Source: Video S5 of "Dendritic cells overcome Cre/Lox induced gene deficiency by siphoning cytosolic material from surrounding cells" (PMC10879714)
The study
The authors ask whether and how dendritic cells, immune cells that present antigen, take up RNA and protein from neighbouring live cells. They use mouse models and co-cultures of dendritic cells with dye-labelled donor cells.

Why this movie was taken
It is one of several live confocal time-lapse videos of the mouse dendritic cell line MutuDC1, which expresses GFP (green), cultured with donor cells. The text gives the donors as COCA mouse keratinocytes; the video's own caption says only donor cells. Blue is most likely CellTrace Violet, a protein dye loaded into donor cells, but no colour key is given for this video. Grey appears to be transmitted light. It is a single panel. Live cultures were kept in chamber slides at 37°C and 5% CO2. No inhibitor is mentioned. Frame interval, total duration and scale are not given, and no clock or scale bar is visible in the first and last frames.

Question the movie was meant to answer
How do the dendritic cells and donor cells physically interact over time, if at all?

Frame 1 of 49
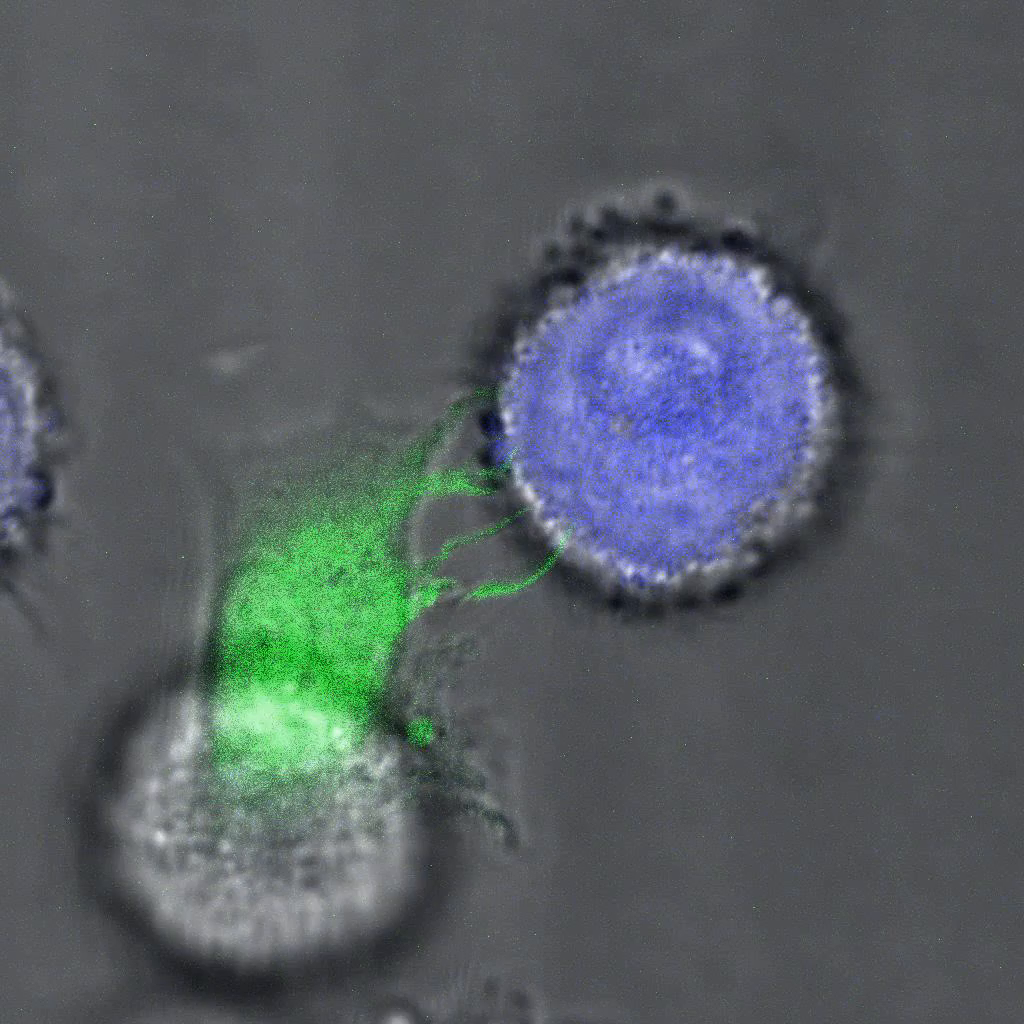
The dendritic cell has already made contact with a neighbouring donor cell, reaching it with several thin processes instead of pressing its body against it. MutuDC1 cells carry GFP, which fills the cytoplasm and so traces even fine extensions. The donor, probably a COCA keratinocyte, is loaded with what is most likely CellTrace Violet, which binds proteins covalently, so dye appearing inside the dendritic cell would suggest transfer of donor material. Dendritic cells normally sample their surroundings with actin-driven dendrites and membrane veils, taking up antigen by endocytosis or phagocytosis. In other work they also tear small pieces of membrane from live cells (trogocytosis), perhaps with some cytosol (PMC9647004). The movie asks which kind of contact, if any, they use here.

At this moment about four GFP-filled processes bridge the gap and end at the near edge of the donor. The donor is rounded, evenly dyed and fringed with small surface projections, so it looks intact. I see no clear dye within the dendritic cell. Its opposite end overlaps a granular, rounded body that is out of focus and shows no clear dye in this plane; it could be a second cell or another part of the same one. Faint veil-like membrane and a GFP-positive sphere lie alongside. Whether the processes merely touch, grip or penetrate the donor cannot be judged from one optical plane.

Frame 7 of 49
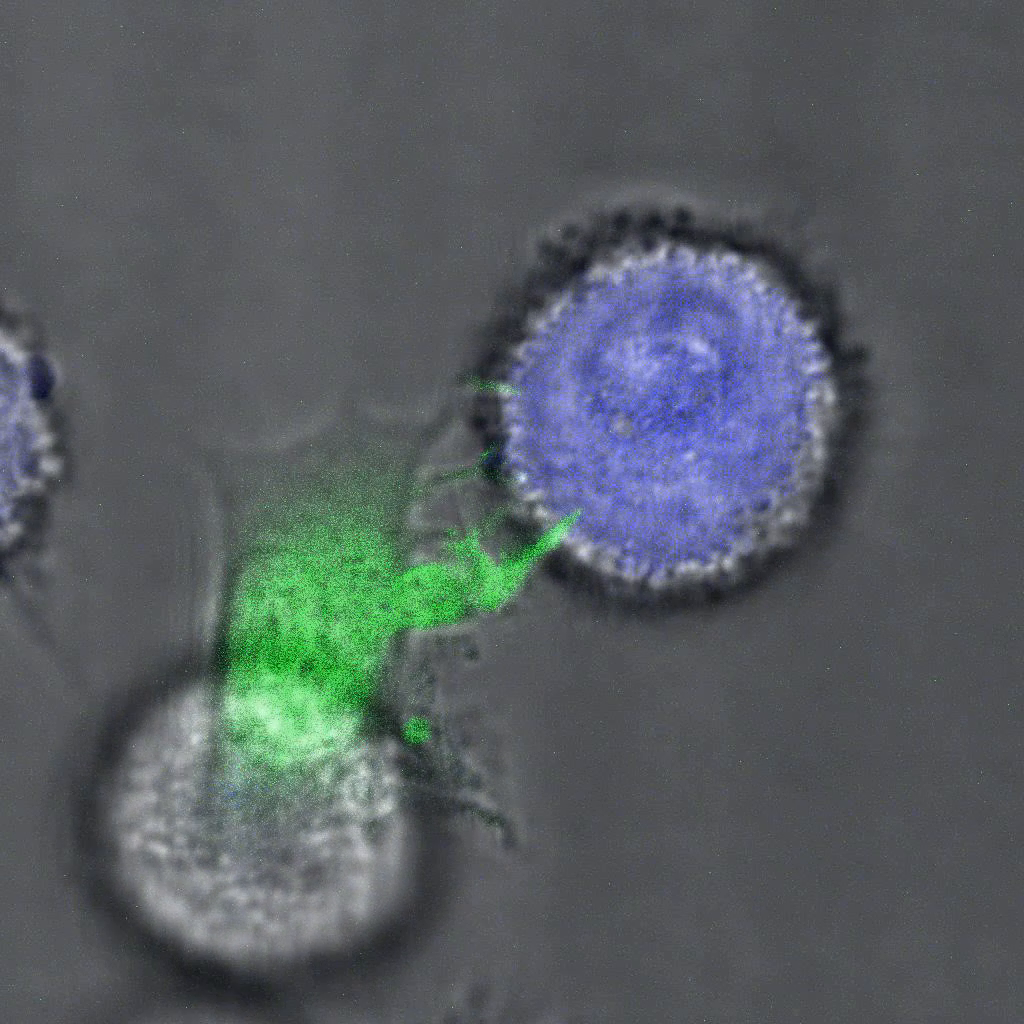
The dendritic cell is shifting from several slender contacts to one dominant arm, committing cytoplasm to a single site on the donor. The lowest contact thickened from both ends: a stub at the dendritic cell body swelled steadily, while a GFP-filled patch grew at the donor's edge and became forked. By now the two form a nearly continuous arm with short side branches, its tapered tip overlapping the donor's rim. The gap between them earlier was probably a stretch that was too thin or out of focus.

The upper processes have thinned to faint threads, and GFP has dimmed in the part of the cell they arose from, so cytoplasm has probably been redirected into the arm. Branched actin growth is a likely driver, though movement through the focal plane could contribute.

The donor stays round, evenly dyed and in place, and no clear dye lies in the arm. This is stronger engagement, not yet evidence of uptake; the overlap could mean the tip lies over, under or within the donor.

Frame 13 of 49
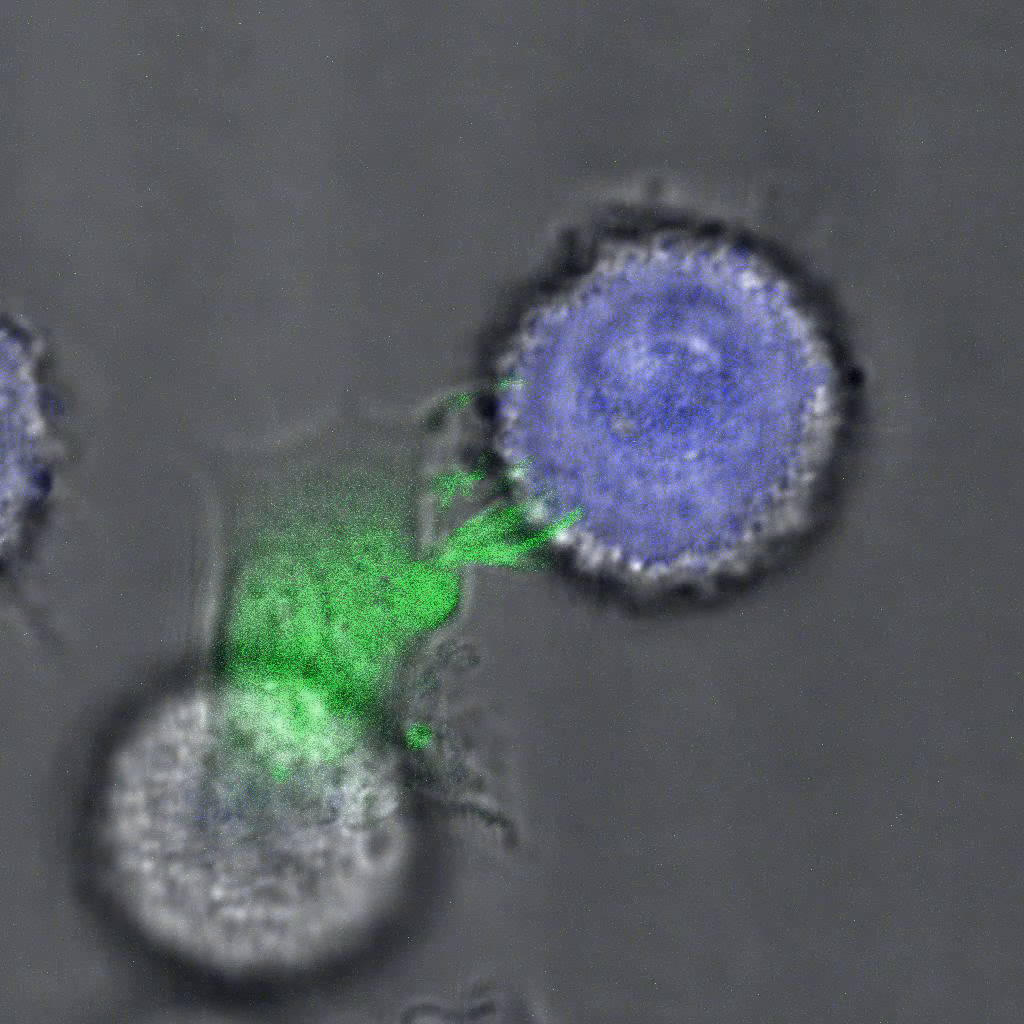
The dendritic cell is spreading its grip: the single arm has become a small fan of processes on the donor, so the commitment to one site I described earlier was temporary. The arm's thick base first widened and merged into the cell body as a rounded lobe. GFP-filled membrane then spread beside the original tip and split into prongs, which now reach the donor's rim through a narrower neck. Slender contacts higher up persist as broken threads, with a brighter branched patch on one of them.

The original tip held almost the same spot on the donor while everything behind it was remodelled, suggesting it is anchored by adhesion. Branched actin assembly probably builds the fan, and contraction may be drawing the base back, although tilt out of the focal plane could also narrow the neck.

The donor remains round and evenly dyed, with no visible bite or dye entering the prongs. Faint dye over the granular body at the cell's far end is too weak, and its location too uncertain, to count as uptake.

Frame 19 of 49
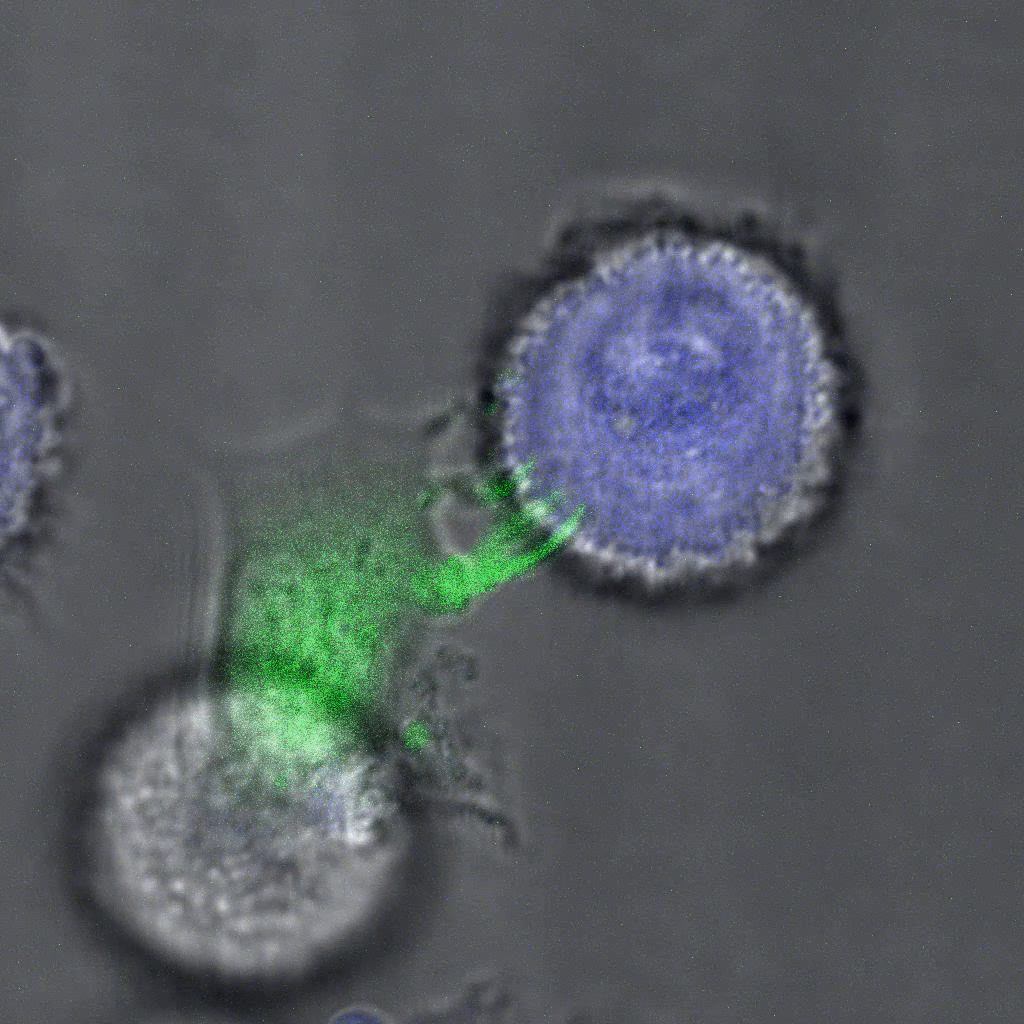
The dendritic cell is drawing its thick lobe back into the body while the fan on the donor consolidates into a stout, forked arm. The lobe at the arm's root loses nearly half of its GFP relative to the rest of the body, and its outer edge retreats. The fan beyond keeps its GFP, filling slightly by mid-interval, and its near end reaches back across the narrow neck. The result is a bright swelling in the arm, joined to the body by a dimmer stretch. This fits contraction or retrograde flow drawing the base back behind an attached front, though a focal shift could dim the junction.

The lower prong still ends at nearly the same spot on the donor, supporting a lasting anchor. Above it, membrane now borders a rounded opening between neighbouring processes, and more GFP gathers at the donor's rim while the topmost thread fades.

The donor stays round and evenly dyed, with no visible bite. A refractile, textured patch has emerged at the dendritic cell's far end, perhaps ruffling membrane, with faint dye nearby. I see no dye travelling along the arm, so its source remains unknown.

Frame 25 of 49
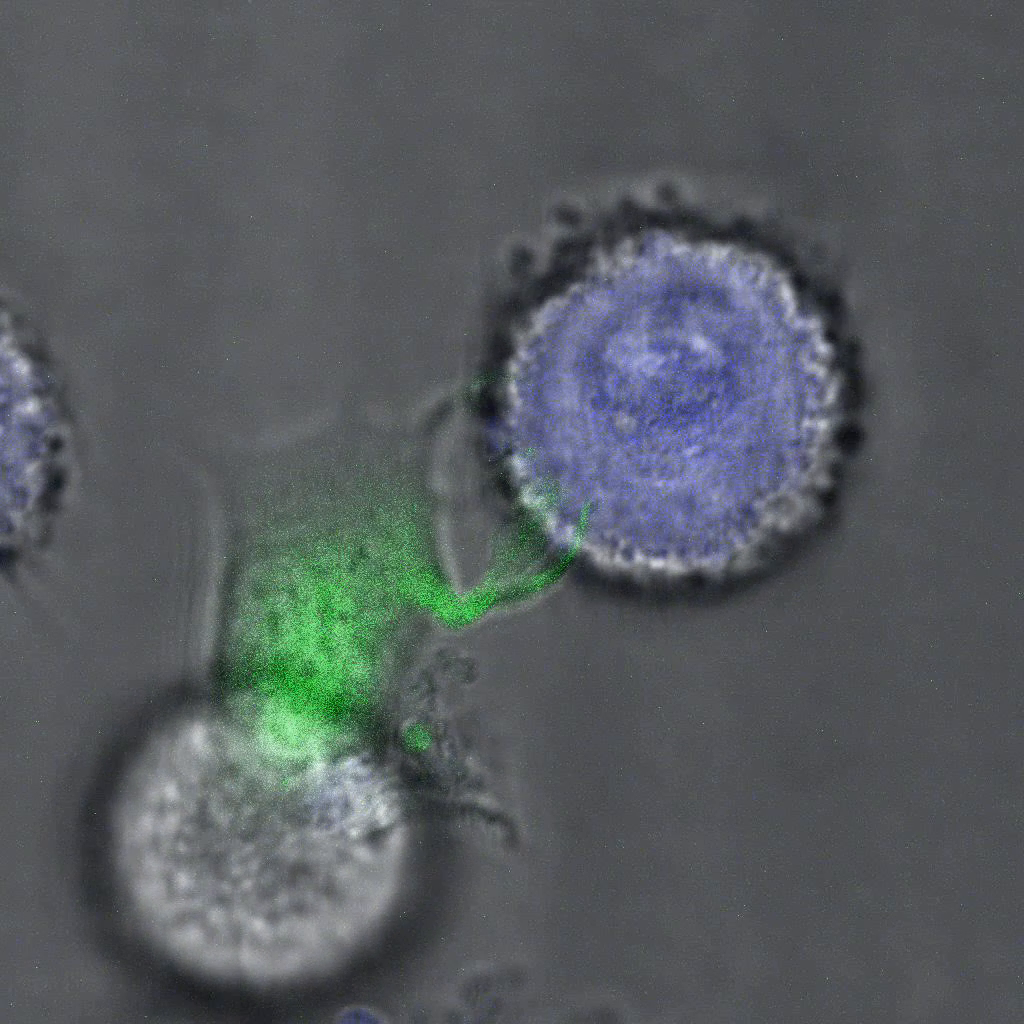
The dendritic cell is thinning its grip on the donor without letting go. GFP leaves the stout arm, which ends the interval with about a third less relative to the body, while its bright swelling slides inward to the shoulder of the body. This probably reflects return flow as the actin supporting the arm is dismantled, continuing the inward retreat begun with the lobe.

The short bridge above the arm does the opposite for a moment: it fills with GFP over the first two frames, linking the body to the donor's rim, then empties almost as fast. The opening beneath it lengthens into a tall gap bordered by thin, GFP-poor membrane. What remains is a slender, elbowed arm that splits into fine prongs. The lower prong curves onto the donor near its old contact, again suggesting durable adhesion, and the bend argues against a strong straight pull.

The donor keeps its shape and dye, though its upper fringe looks more knobbly, perhaps small blebs. I see no dye in the arm; the faintly dyed patch at the dendritic cell's far end persists, its source still unknown.

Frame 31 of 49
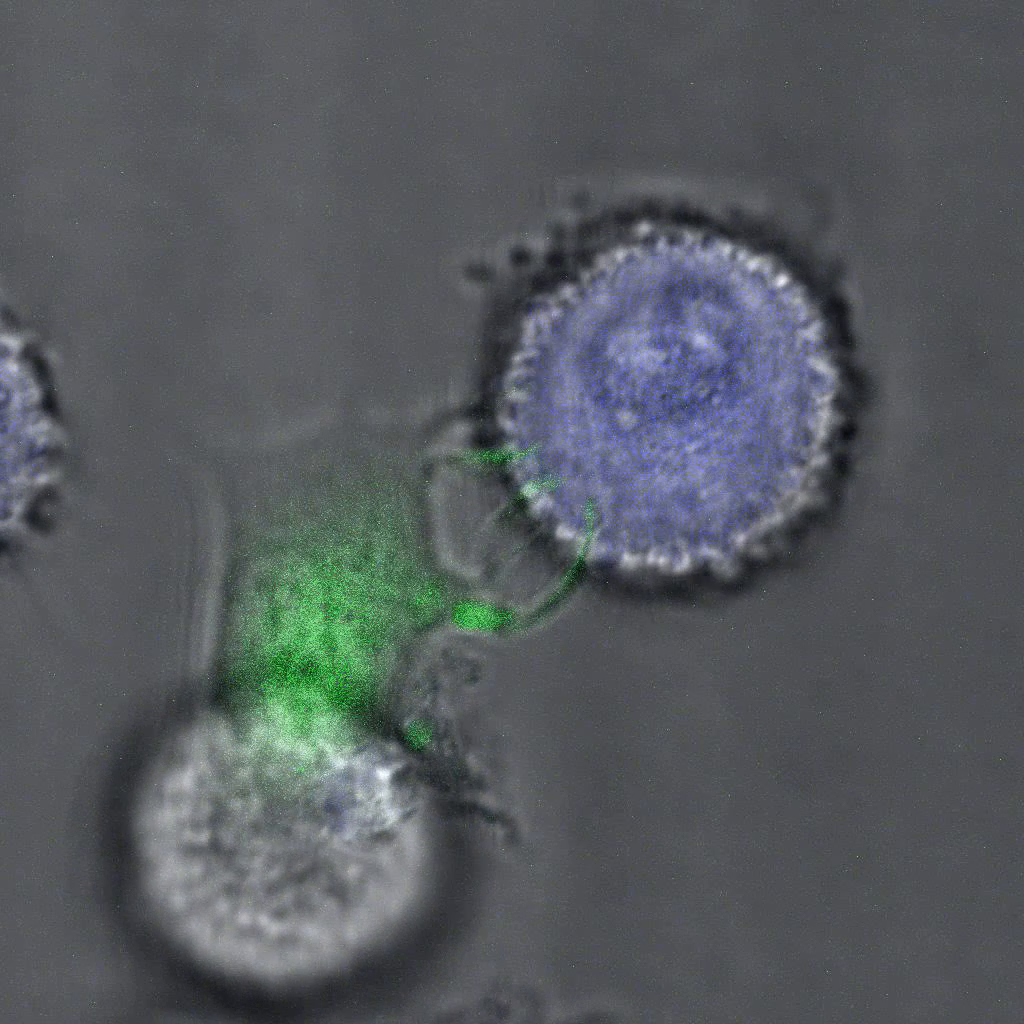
The dendritic cell keeps hold of the donor while GFP redistributes within its arm, gathering inward rather than being pumped out. GFP first sits in a knob at the arm's root as the stretch beyond dims. Around mid-interval the outer arm brightens, starting beside the donor's edge, and then shortens into a compact swelling farther in, while the root knob fades in place. A squeeze from the knob would not give this order, because the neck between knob and swelling stays dim. Contents of the outer arm are more likely being collected toward the body, although the abrupt brightening could also mean that part of the arm moved into focus.

The lower prong still curves to nearly the same spot on the donor, so this anchor outlasts another redistribution. Higher up, a short GFP-filled process has brightened at the donor's rim, restoring a visible upper contact across the widened, membrane-bordered opening.

The donor remains round and dyed, though its knobbly fringe is rearranging. I see no dye in the arm. The granular body slides relative to the GFP-filled cytoplasm, slightly favouring a separate cell; the dyed patch beside it still has no clear source.

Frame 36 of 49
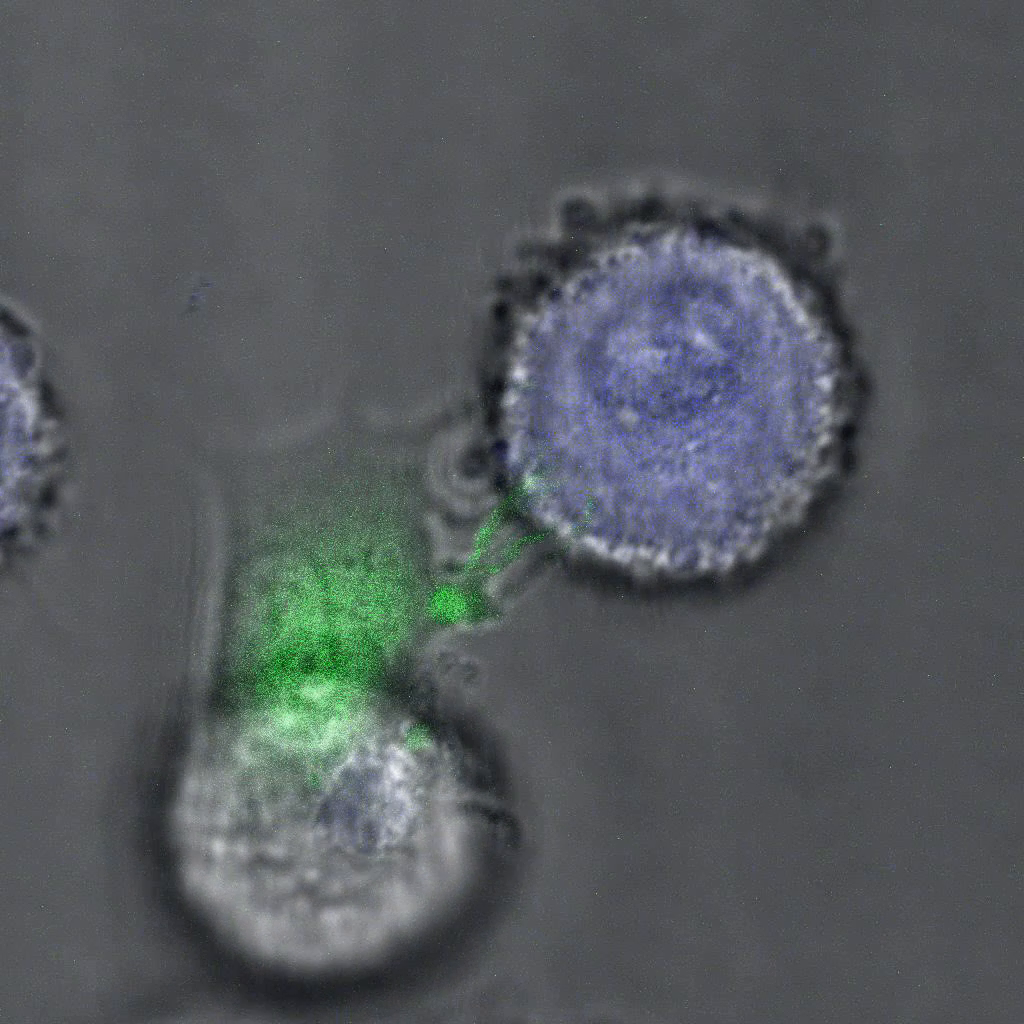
The dendritic cell is emptying its curved hold and forming shorter, straighter contacts, probably drawing its arm under tension. The swelling slides steadily back to the body's edge while the shaft of the curved lower prong loses GFP and gives way to a straighter line. Its fine tip nevertheless still overlies the donor at the old spot, so that contact outlasts the filling of its shaft. Meanwhile the topmost process fades, and an oblique process brightens early between swelling and donor; by now two diverge from it. Actomyosin contraction against adhesive tips would explain this, and it qualifies my argument against a straight pull. The donor is not drawn closer, so any force is small or well resisted.

Within the shrinking upper opening, a dyed knob stands out on the donor's rim and a darker one with little dye appears beside it. These are probably donor blebs; the rings around the darker one look like its out-of-focus halo, not membrane closing on it. I see no detachment or engulfment. Other rounded blebs protrude from the donor, suggesting its cortex is active or stressed.

The dyed, textured patch at the far end enlarges steadily as the granular body slides toward it. It could be previously captured donor material or a separate dyed cell coming into focus; no dye reaches it through the arm.

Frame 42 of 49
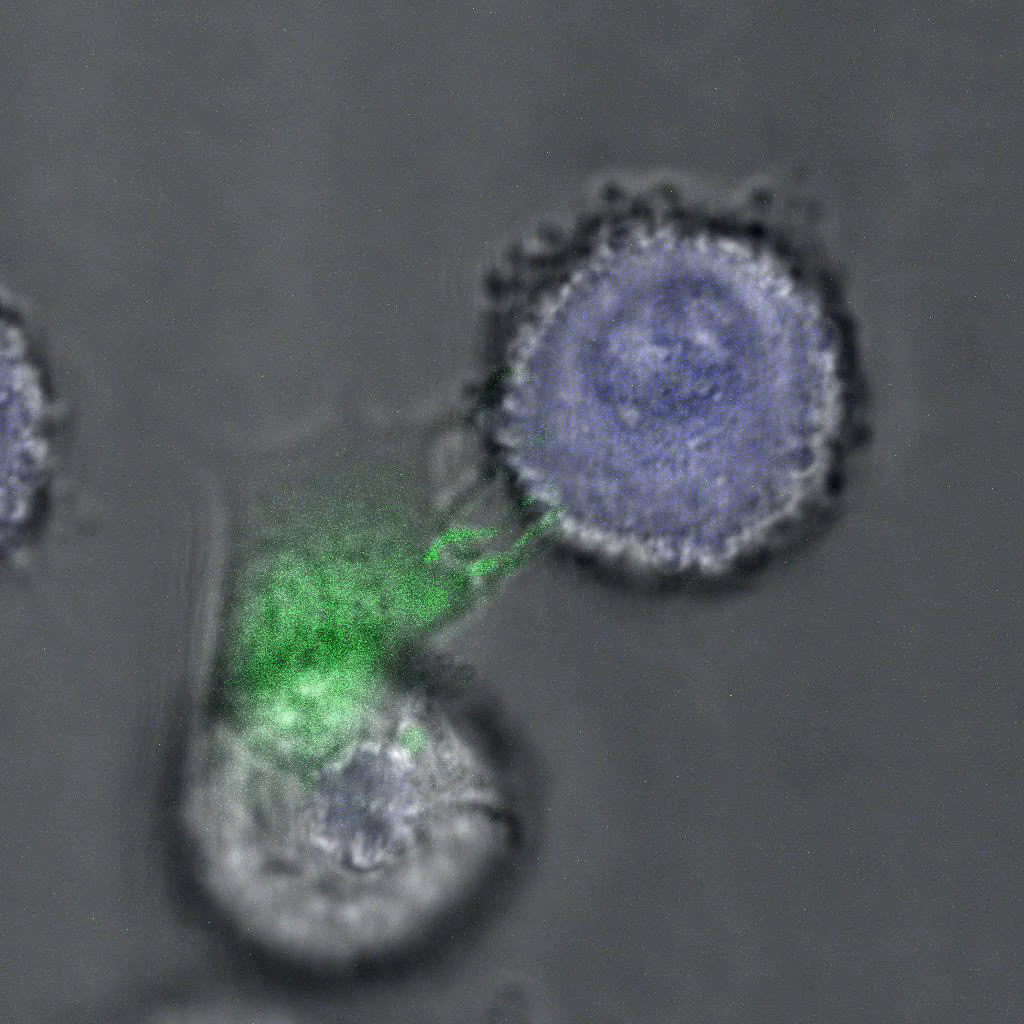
The dendritic cell releases its longest-held contact and reabsorbs its swelling, leaving a small network of processes at the donor's rim. The fine lower tip, which had overlain the donor at one spot through many changes of the arm, withdraws across the rim over a few frames early in the interval and is gone. The bright knob dims steadily and merges with the advancing shoulder of the body, while GFP later gathers farther along the lower process, which now ends at the rim. The oblique process loses its visible link to the knob early, its base shifting sideways before it curves into a loop with the lower one, and it stops short of the donor. Loss of tip adhesion followed by retraction would explain the release; in HeLa filopodia, tip adhesion depends on myosin IIA and formins (PMC6689027), but neither is labelled here. Thin links may also lie out of focus.

The dark knob at the donor's rim is no longer distinct, but nothing shows that it was engulfed.

The dyed patch widens and gains a scalloped edge resembling the donor's fringe. With the granular body about donor-sized, I now favour a second dyed donor whose cap is entering the focal plane; captured material looks less likely.

